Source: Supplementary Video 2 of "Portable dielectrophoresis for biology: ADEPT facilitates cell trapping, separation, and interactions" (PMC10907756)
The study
The authors built a portable electronic unit that drives six gold microelectrodes independently, and test it for handling cells by dielectrophoresis. In a non-uniform electric field, cells may move towards electrodes (positive dielectrophoresis) or away from them (negative), depending on cell type and signal frequency.

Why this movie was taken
It tests a mixed sample of two species, live baker's yeast (Saccharomyces cerevisiae) and the bacterium Bacillus subtilis DSM 402, in low-conductivity DEP buffer. It is a single transmitted-light view with no described stain or fluorescent marker. The six dark shapes are the electrodes; their tips are 30 µm wide and enclose a circle 100 µm across. Degree labels on them give the signal phase. Frequencies used include 10 and 300 kHz, at 10 or 20 Vpp. Some cells settle on or stick to the chip before the field is applied. Recorded at 7 frames/s; playback speed is not stated and the frames shown have no clock.

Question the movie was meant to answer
How does each cell type respond, and where does it go, when the signal is applied and its settings are changed?

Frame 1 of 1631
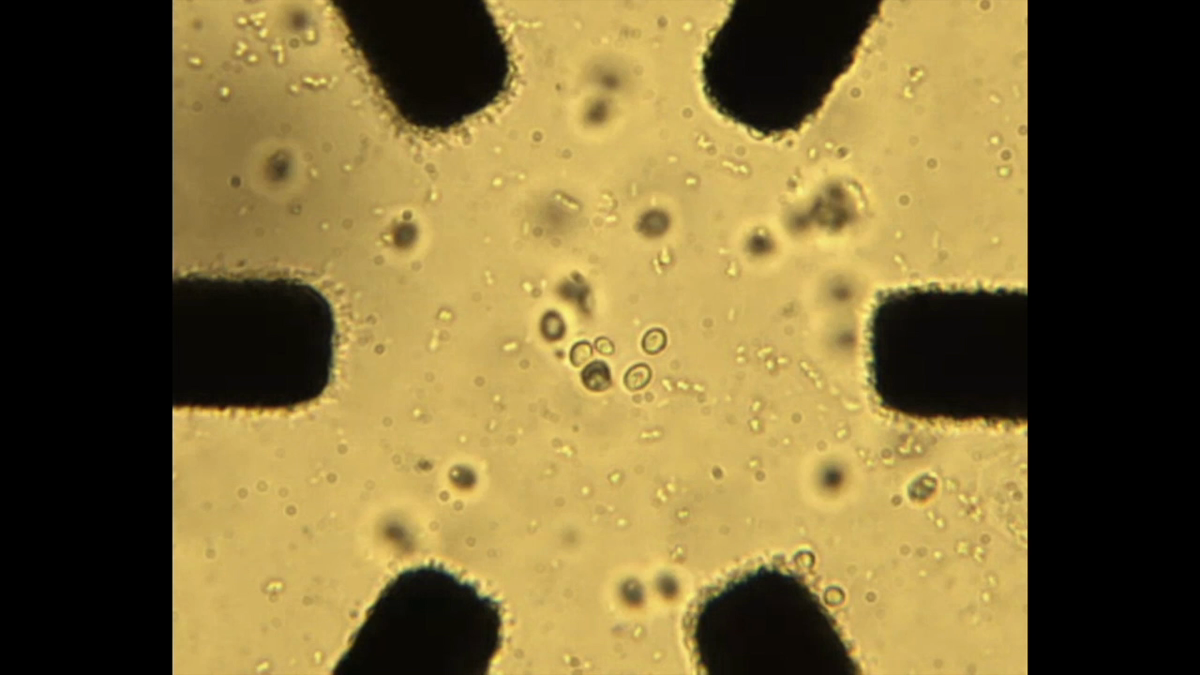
Two microbes of very different size share a low-conductivity buffer between six electrode tips. The budding yeast are ovals about 5 µm long with refractile walls, while *B. subtilis* appears as rods a few micrometres long, single or in short chains. A non-uniform field polarises each cell, and the cell moves up the gradient if it is more polarisable than the buffer and down it if less. From other work, an intact yeast membrane insulates the cytoplasm at low frequency and favours repulsion, whereas at higher frequency the field reaches the ion-rich interior and favours attraction. The bacterium's charged, ion-holding wall may let it be attracted even at low frequency. Dielectrophoretic force scales with cell volume, so the rods should feel a weaker pull. The experiment asks whether these differences separate the species.

For now the cells look largely unsorted. Rods lie scattered across the gap, and yeast occupy several depths, some sharp near the chip and others blurred, probably still suspended. No phase labels are shown, so the field is probably off. However, a loose yeast group sits near the centre and a fine fringe, possibly bacteria, lines the electrode edges. Both could be chance settling and adhesion or remnants of earlier field exposure; one frame cannot tell.

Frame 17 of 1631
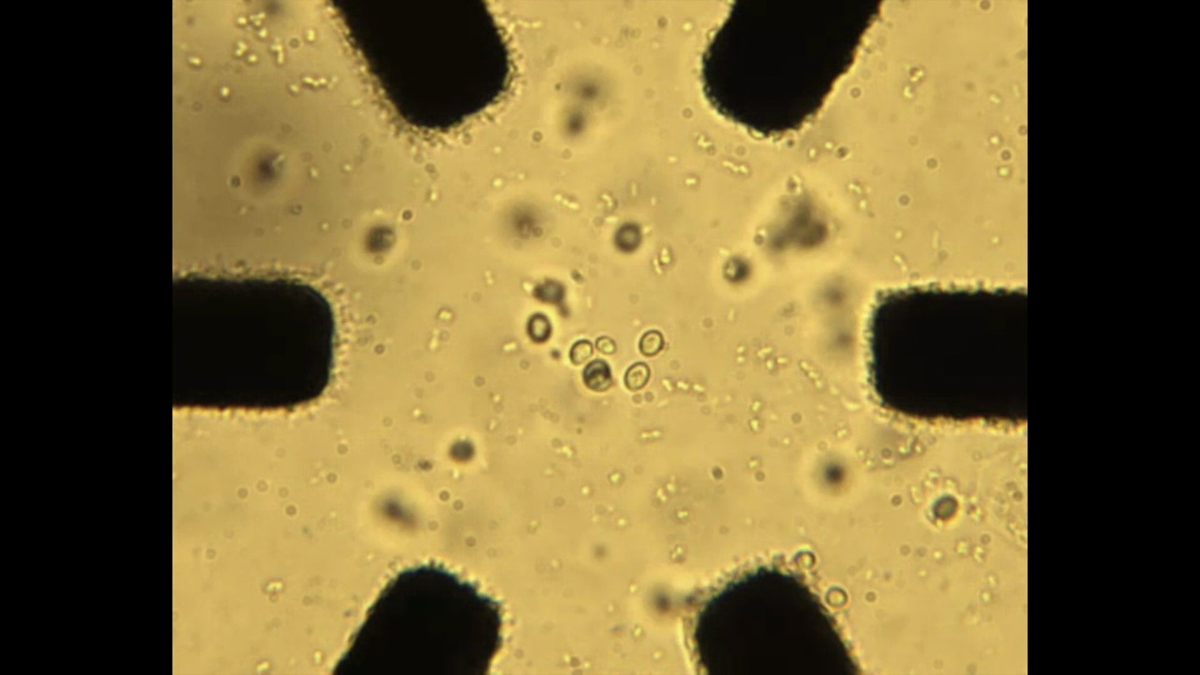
The suspended yeast are being carried by a slow, non-uniform flow, while the cells on the chip stay put. Over 16 frames many out-of-focus yeast shift by about one cell length, but in different directions: those in the upper half move outward past the centre or down from the upper-right tip, those at the lower left move up, and a pair near the bottom drifts to the lower-right electrode, where one reaches its edge.

Neighbours of similar blur move together and cells do not sort toward or away from all six tips, which fits fluid carrying them better than dielectrophoresis. Probable drivers are residual convection or settling currents; a weak field effect cannot be excluded, though no phase labels show.

The rods hold their places, even as blurred yeast pass over them, so most visible *B. subtilis* are probably stuck to the surface. Several sharp central yeast are also nearly stationary, suggesting they have settled or adhered there.

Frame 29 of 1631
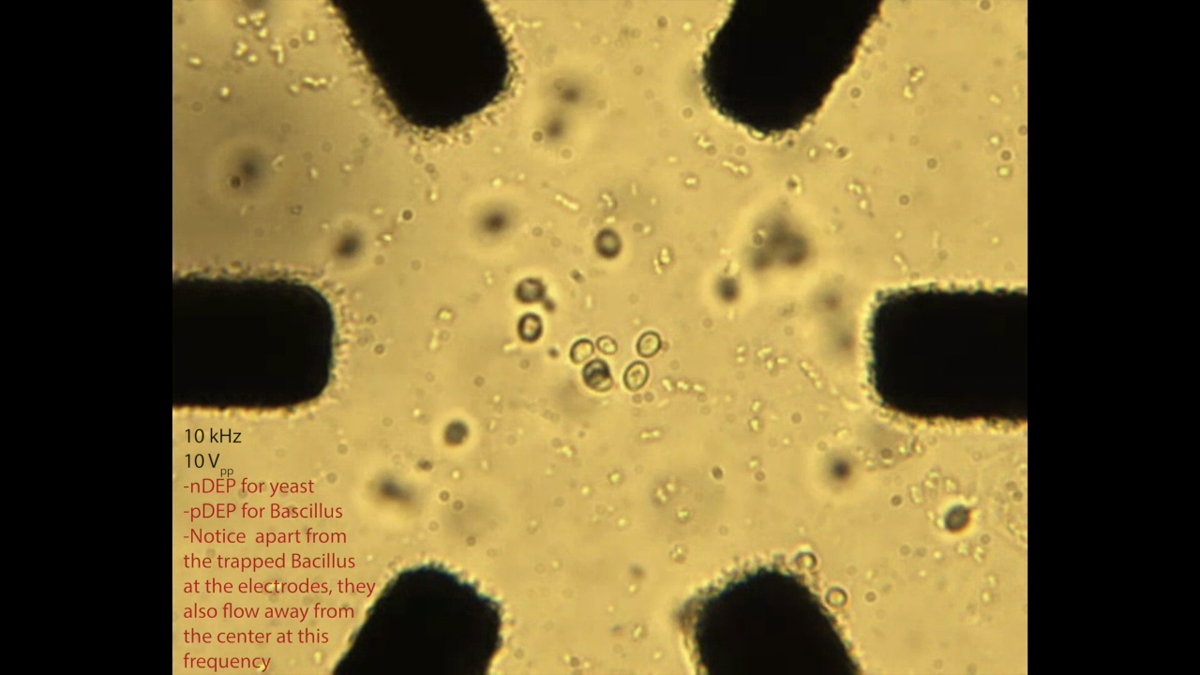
The caption now states 10 kHz, 10 Vpp, with yeast repelled and *B. subtilis* attracted, but the cells do not respond to it. Suspended yeast keep drifting as slowly as before the text appeared, and no phase labels mark the electrodes yet, so the field is probably still off. The nearly motionless central group and the electrode fringe, neither seen forming here, then reflect settling, adhesion or an earlier field exposure.

The drift covers about a cell length in mixed directions: upper yeast go sideways toward the left, lower-left ones up, a clump near the upper-right tip inward, and one near the lower-right electrode into its edge. Repulsion from six tips would not do that, so residual convection or settling currents remain the likeliest drivers. Most visible rods stay fixed, probably adhered; the outward bacterial flow the caption mentions is not resolvable here.

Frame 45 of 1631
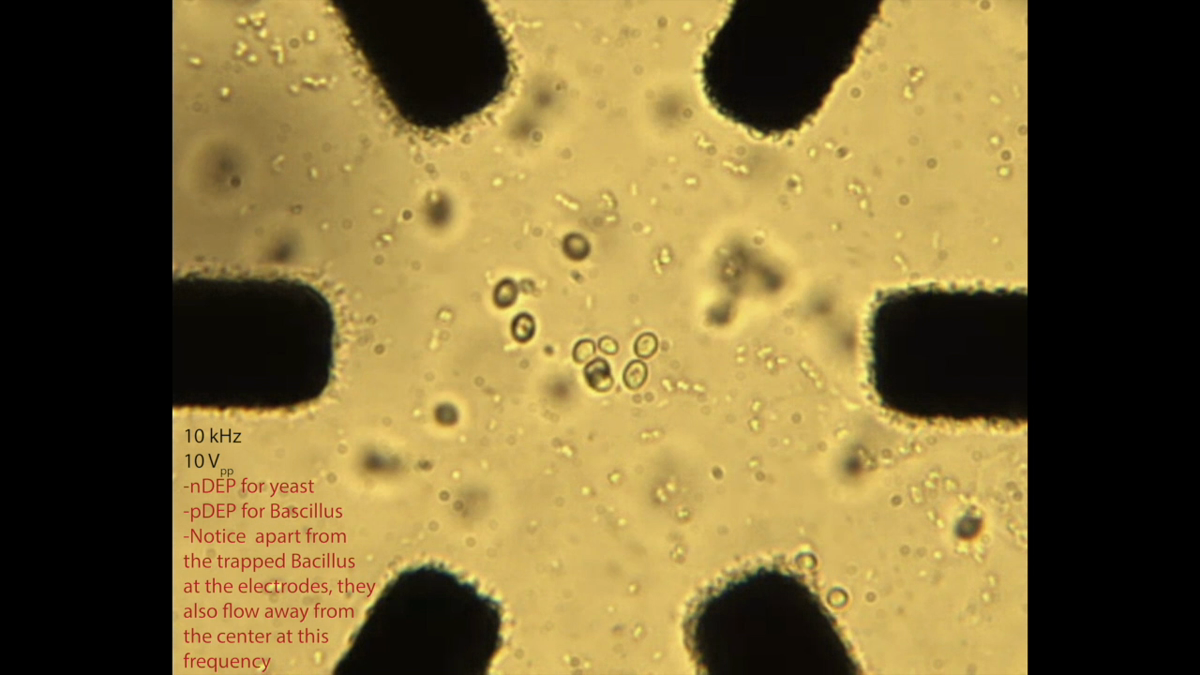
Suspended yeast are still carried by flow alone, which probably slows toward the chip. Over these 16 frames the most blurred cells travel furthest: one moves more than two cell lengths to the left electrode's upper edge, and another upper yeast goes about as far left. The sharper cells left of centre move one length or less, and the central group stays put, so it has probably settled on the chip. Yeast reach an electrode edge without being turned back, as expected if the field is still off.

Near the upper-right tip, a loose clump drifts inward and a neighbouring single yeast closes up to it, probably because the clump turns in the current.

A yeast left of centre swings its small attached body, probably a bud, steadily through about 50 degrees, as shear on a tethered or slowly tumbling cell could do. The visible rods hold position, and no new bacterial trapping is evident at the electrodes.

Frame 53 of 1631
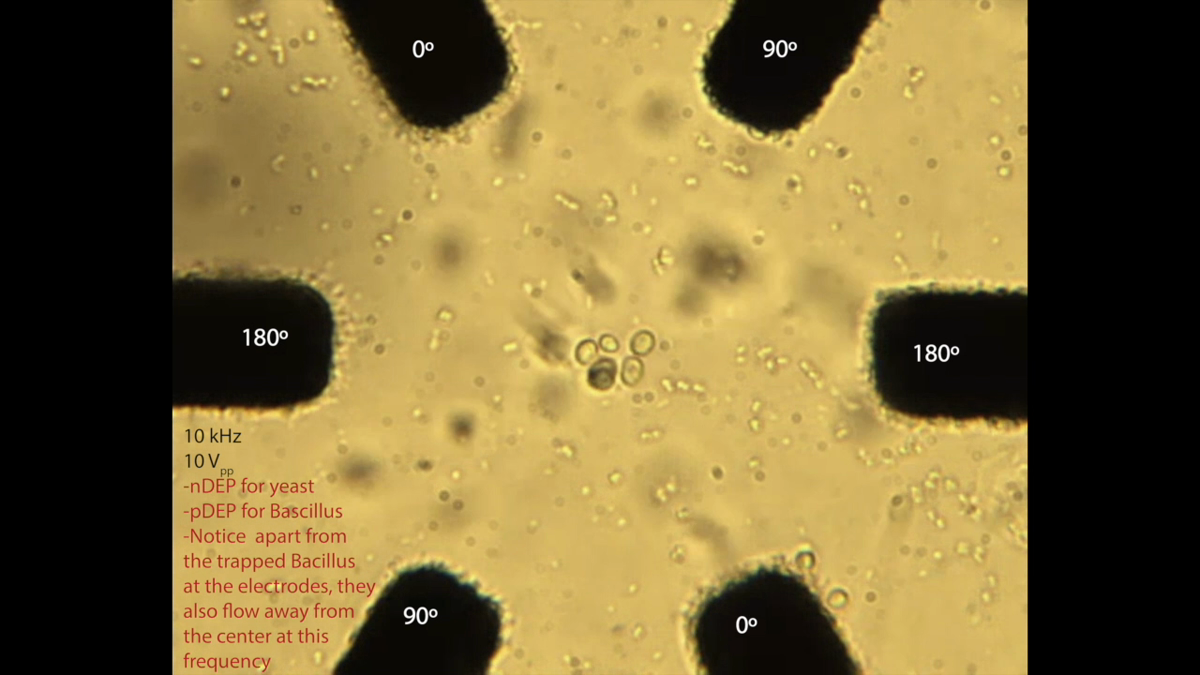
The field has very probably just come on, and yeast now respond as a population. As the phase labels appear, slow drift gives way to a sudden inward rush: yeast left of and above the central group smear into streaks heading toward it, the loose clump moves inward, and a new streak lies inside the lower-right tip. Opposite electrodes share a phase, so their fields should cancel at the centre, the minimum that repelled yeast seek.

Many suspended yeast also blur while rods and central yeast stay sharp, so they are probably being lifted from the chip, where the field is strongest. One lower-left yeast still moves outward, so flow probably persists. The central group closes up slightly, while two yeast on the lower-right electrode stay put, probably adhered.

The central group and the electrode fringe were already in place, so both predate this activation. Visible rods have not moved; bacterial attraction remains unshown.

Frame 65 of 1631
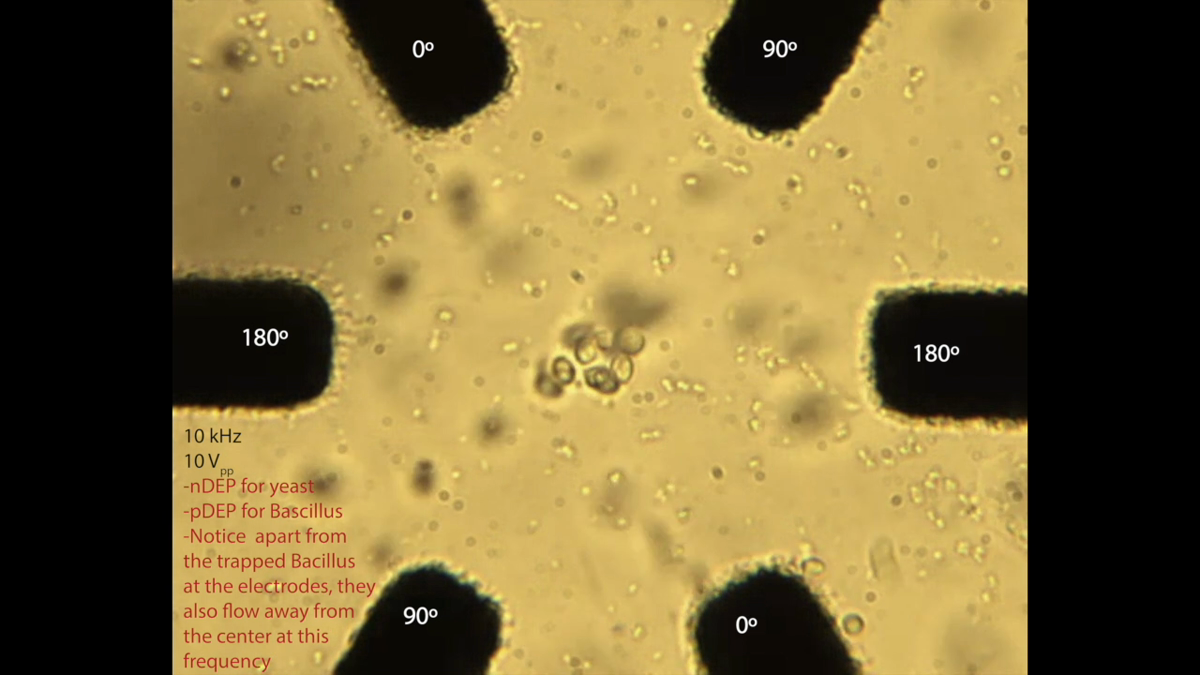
The yeast trap at the centre is holding and recruiting cells, but only over a short range. After the fast inward jump at field onset, the yeast arriving from the left settles against the group and comes into focus as two cells, a budded pair or two neighbours. Another closes in from above and the original five pack tighter. This slowing fits repulsion fading toward the field minimum; attraction between field-induced dipoles probably helps the contacts.

Farther out and higher up, blurred yeast are not converging. They nearly all drift the same way, two to three cell lengths toward the left electrode's side, so those on the left leave the centre while those on the right approach it. A shared current explains this better than radial repulsion, and it may also be carrying the clump now overlapping the group.

I called the two yeast on the lower-right electrode adhered, but one slides about a cell length along its edge, away from the tip, as repulsion or flow could cause. Visible *B. subtilis* rods remain fixed.

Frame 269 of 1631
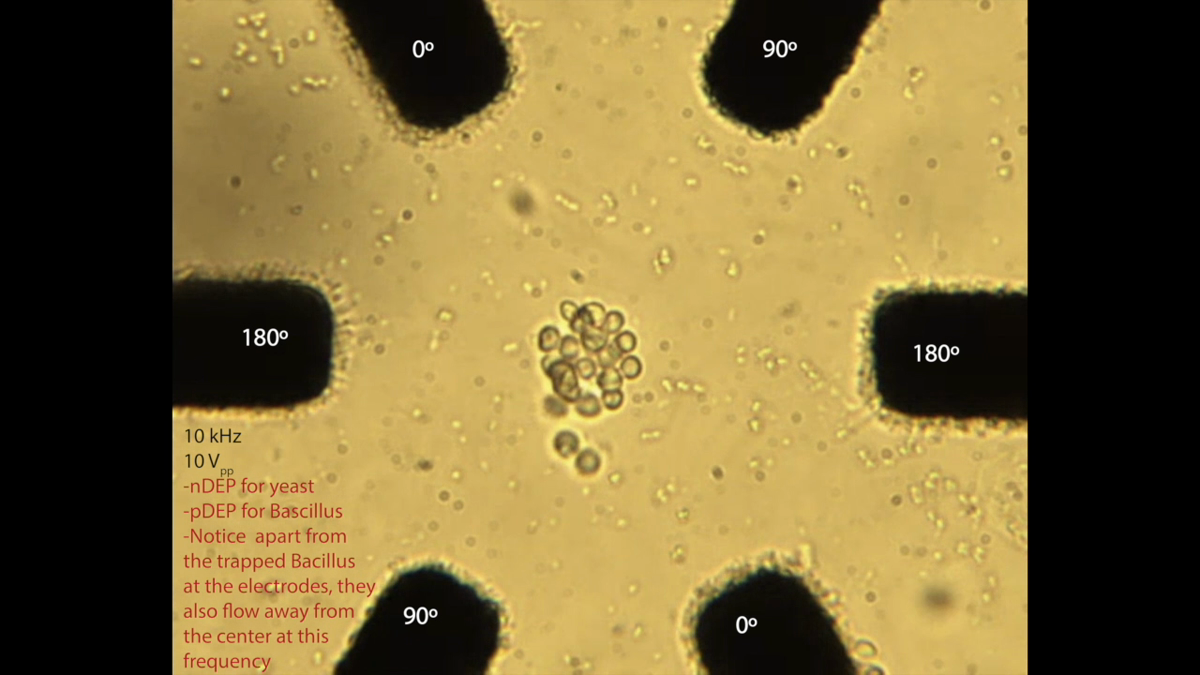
The central trap now gathers yeast from well beyond its starting group, so my frame 65 reading of "only a short range" was too limited. Recruitment is fast at first: by about frame 91 the cluster has roughly doubled to some twenty cells while the blurred yeast around it mostly vanish, many joining it and others perhaps swept out of view. It then packs into a rounder, partly stacked pile and slows to late arrivals in ones and twos. Two yeast reach it from the left and merge, and another pair now waits just below. Cells keep changing places, so most are held by the field rather than stuck to the chip. Dipole attraction may help them touch.

Both yeast on the lower-right electrode have slid farther outward along its edge, away from the strong field at the tip.

The fringe has thickened most clearly on the right electrode, labelled 180°, and only slightly on the upper-left tip. This is the first visible support for *B. subtilis* being attracted to the electrodes, though single arrivals are not resolved. Rods stuck to the chip between electrodes remain fixed, so adhesion outweighs the field for them.

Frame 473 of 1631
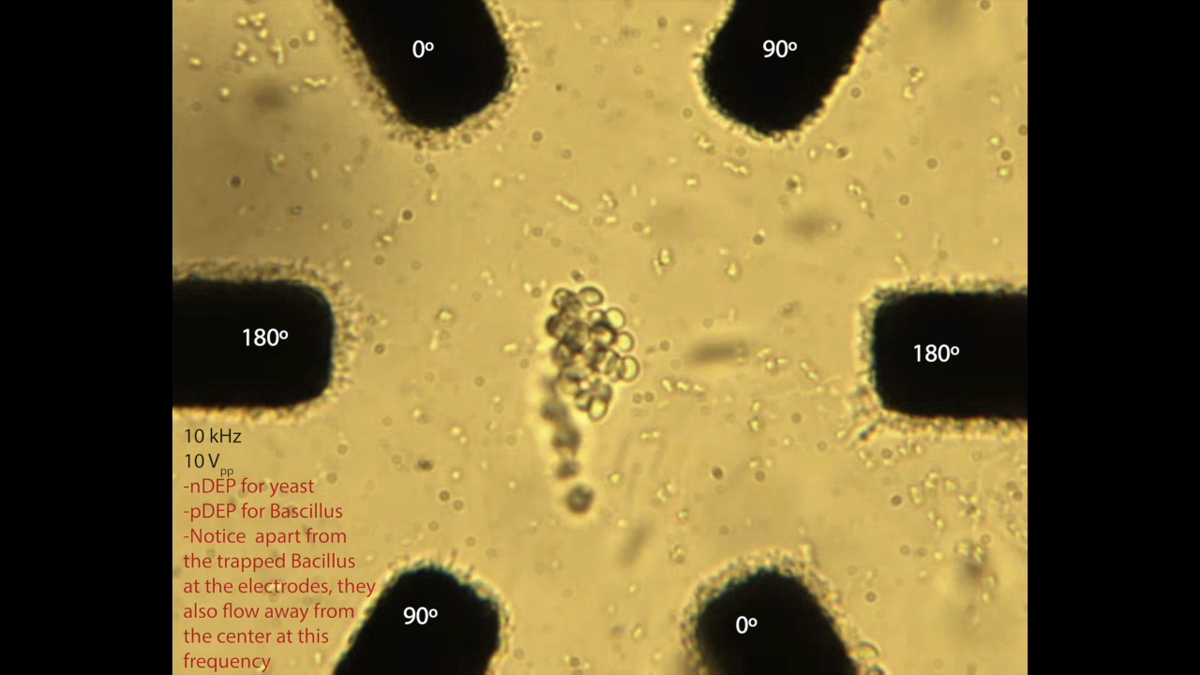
The central trap still holds yeast and now captures a whole string of them at once. The pair waiting below joins the pile, and a later single yeast hovers below it, then moves up and joins by about frame 454. Meanwhile an elongated blurred yeast clump drifts in between the right and lower-right electrodes, sweeps inward on a curved path, and swings against the pile's underside around frame 466. There it forms a tail of about four yeast linked end to end. The string was therefore already elongated when it arrived, and was not assembled by the pile. Field-induced dipoles may hold it together as a "pearl chain", but adhesion between its cells would look the same. Its blur means it came in above the chip.

A trailing yeast follows the same way in and other suspended cells smear into streaks that are not all radial, so flow still helps deliver cells to the range of the repulsion.

The fringe keeps thickening, clearly on the upper-left tip and at the right electrode's lower corner, which strengthens the case for *B. subtilis* accumulating there. Faint streaks below the pile may be moving rods, but their direction is unresolved. Adhered rods stay fixed.

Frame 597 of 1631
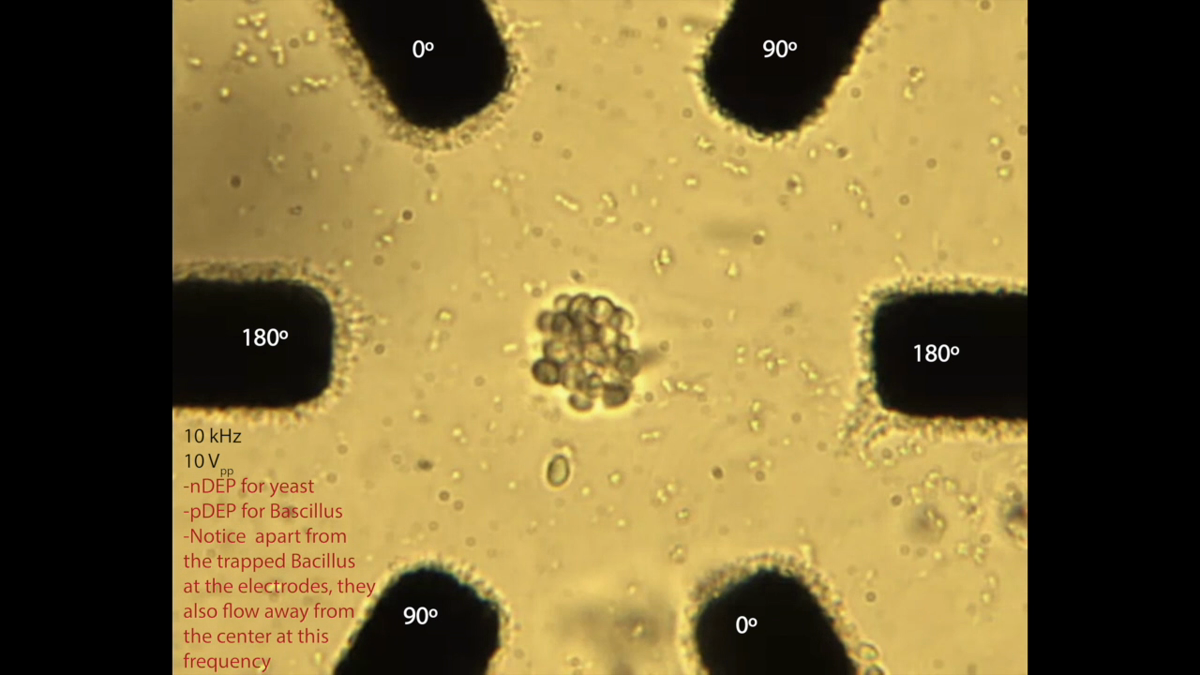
The central field minimum has absorbed the yeast string and reshaped the pile from an elongated raft into a rounder, partly stacked cluster. The string breaks up as its cells sharpen and move in one after another, so it was no stable pearl chain; one outer cell is left behind below the pile.

That lone yeast settles slightly farther out, then spins in place. Its long axis turns steadily in one sense, anticlockwise as viewed, completing a half turn about every 13 frames (about 2 s at 7 frames/s). It therefore neither sticks to the chip nor rocks at random, and weak repulsion near the minimum probably balances flow or friction. Such constant one-way turning fits electrorotation, in which the induced dipole lags a rotating field, if the phases step around the ring as labelled. A steady local eddy could also turn it.

Recruitment is now slow, with a few blurred yeast drifting by and one streak reaching the pile's right side. The fringe broadens at the right electrode's lower corner, consistent with further *B. subtilis* capture, while adhered rods stay fixed.

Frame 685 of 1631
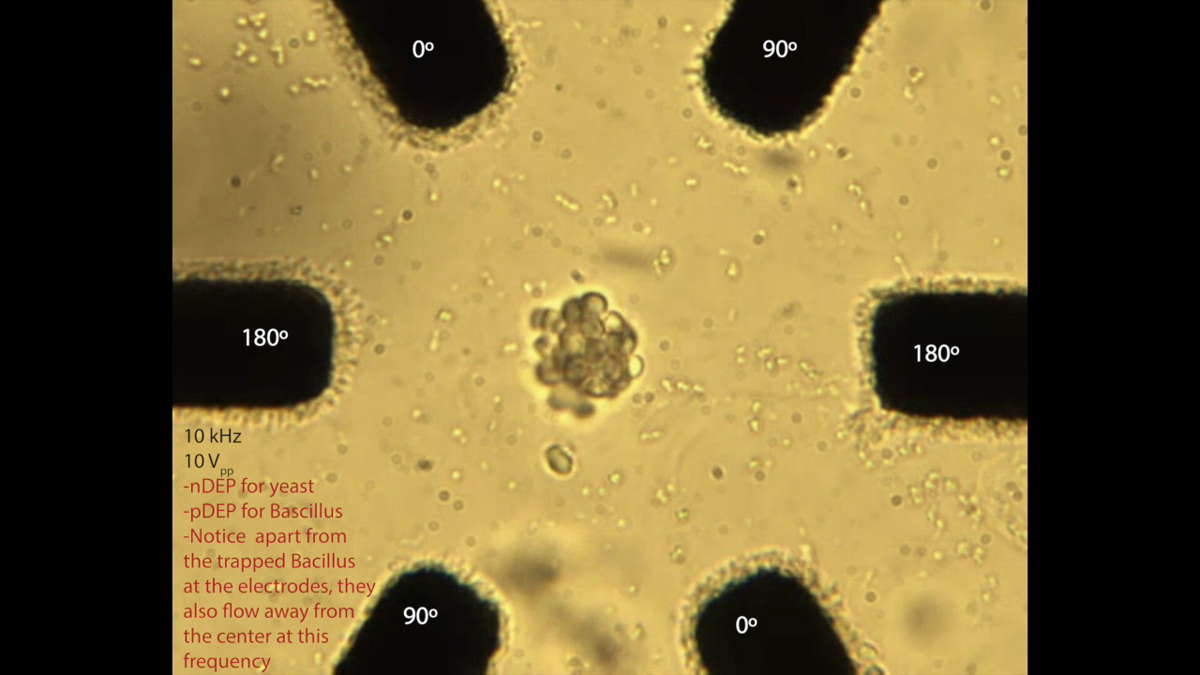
The central trap is near steady state: it holds the yeast pile in place while the cells inside keep trading positions. The pile loosens, with cells standing out from its rim and a gap opening on its right, then packs again as blurred yeast come in along its underside. The repulsion confines the group without fixing any cell's place, and cells at different heights still shift over one another.

The lone yeast below keeps spinning in the same sense and at the same rate, a half turn about every 13 frames, while it creeps less than half its length toward the pile. A rate this constant points to a steady torque, from electrorotation or a stable eddy, rather than to gusts of flow. The pile as a whole creeps round in the same sense but far more slowly, probably because touching cells and the chip resist it.

A strongly blurred yeast clump drifts from between the lower electrodes to near the lower-left tip and lingers. It is probably high above the chip, where the field is weak and flow dominates.

The *B. subtilis* fringe persists with fine outward bristles, perhaps rods aligned along the field, but grows little. Adhered rods stay put.

